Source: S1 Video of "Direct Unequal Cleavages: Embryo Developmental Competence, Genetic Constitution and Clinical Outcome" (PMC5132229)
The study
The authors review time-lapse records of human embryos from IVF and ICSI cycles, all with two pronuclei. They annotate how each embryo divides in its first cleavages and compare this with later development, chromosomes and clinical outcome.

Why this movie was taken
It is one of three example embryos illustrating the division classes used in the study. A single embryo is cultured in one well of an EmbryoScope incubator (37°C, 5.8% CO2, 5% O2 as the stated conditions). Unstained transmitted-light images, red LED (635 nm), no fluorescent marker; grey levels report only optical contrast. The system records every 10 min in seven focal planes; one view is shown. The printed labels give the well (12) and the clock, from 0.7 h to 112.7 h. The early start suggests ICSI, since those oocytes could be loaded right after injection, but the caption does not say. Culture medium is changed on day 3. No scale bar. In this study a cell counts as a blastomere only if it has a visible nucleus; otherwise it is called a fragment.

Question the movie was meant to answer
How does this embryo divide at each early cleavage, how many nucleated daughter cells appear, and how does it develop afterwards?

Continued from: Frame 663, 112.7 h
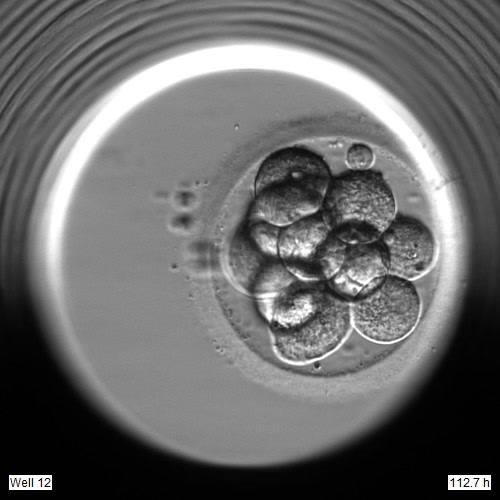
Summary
A human zygote divides its stored cytoplasm by repeated mitosis. Spindles direct actomyosin furrows, and later adhesion and cortical tension should bind the cells into a compacted, sealed embryo. This egg probably expelled its second polar body at 2.4–2.7 h. Two pronuclei were distinct by 11.4 h, met near the centre by 16.4 h and disappeared between 27.2 and 27.5 h. Three furrows then cut the zygote together, starting between 29.2 and 29.5 h and leaving three rounded cells by 29.9 h, probably around a tripolar spindle. The daughters paused for about 12–13 h, then each cleaved in two between 42.5 and 43.6 h, giving six cells. The next cycle lasted about 20 h in the first cell to divide, at 63.3–63.7 h, and about 29 h in another, at 72.7–73.0 h. No clear division followed. About a dozen cells kept shifting and changing shape, but never lastingly compacted or formed a blastocoel by 112.7 h. Aneuploidy is a plausible cause of this arrest; chromosomes were not visible.

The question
The movie answers it partly. The first cleavage is clearly three-way in outline (29.5–29.9 h), and the three cells persist to 42.2 h. Nuclei appear in two of them (33.9–37.9 h, lingering to about 41.5 h in the largest); a third nucleus is only hinted at near 38.2 h, although that cell's later cleavage supports its being a blastomere. The second round appears two-way in all three cells (42.5–43.6 h), giving six, with a clear nucleus in the cell beside the polar body and another seen around 60 h in one of the stacked cells. The third round looks mostly two-way but spread over nine hours (63.7–73.0 h); four cells divide by 67.5 h and one at 73.0 h, while division of the cell beside the polar body, near 69 h, is uncertain. Later development is clearer: no lasting compaction or blastocyst by 112.7 h. One focal plane limits nuclear counts, and the recording cannot show whether arrest was permanent.

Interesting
1. The three daughters cleaved within about an hour, but in the six-cell embryo divisions spread over at least nine hours. Maternal products may drive the early cycles regardless of chromosome content, with imbalance felt later, around genome activation, as proposed for embryos after tripolar mitosis [PMC5575028]. The timing is fairly certain, the cause speculative. Sequencing each blastomere's DNA and RNA in donated embryos, with timed transcription inhibition, would test it.

2. From about 68 h cells slid over one another, and inner cells crowded together near 105.7 h only to show separate contours again by 107.0 h. Another embryo filmed in the same study had merged its inner borders by 98 h and opened a cavity by 103 h. Active cortices without strong adhesion would explain this difference. I am confident of the sliding, less sure whether compaction was ever attempted. Live actin and myosin imaging, then E-cadherin staining, would distinguish these.

3. Vesicle-like bodies gathered in the central cleft from about 38.9 h, before the second cleavage. If they are fragments, they could carry cytoplasm or lost chromosomes away from the cells, which other work links to multipolar divisions [PMC10875028]. Their presence is fairly certain, their contents unknown. DNA staining and sequencing of isolated bodies, with membrane imaging of their origin, would tell.

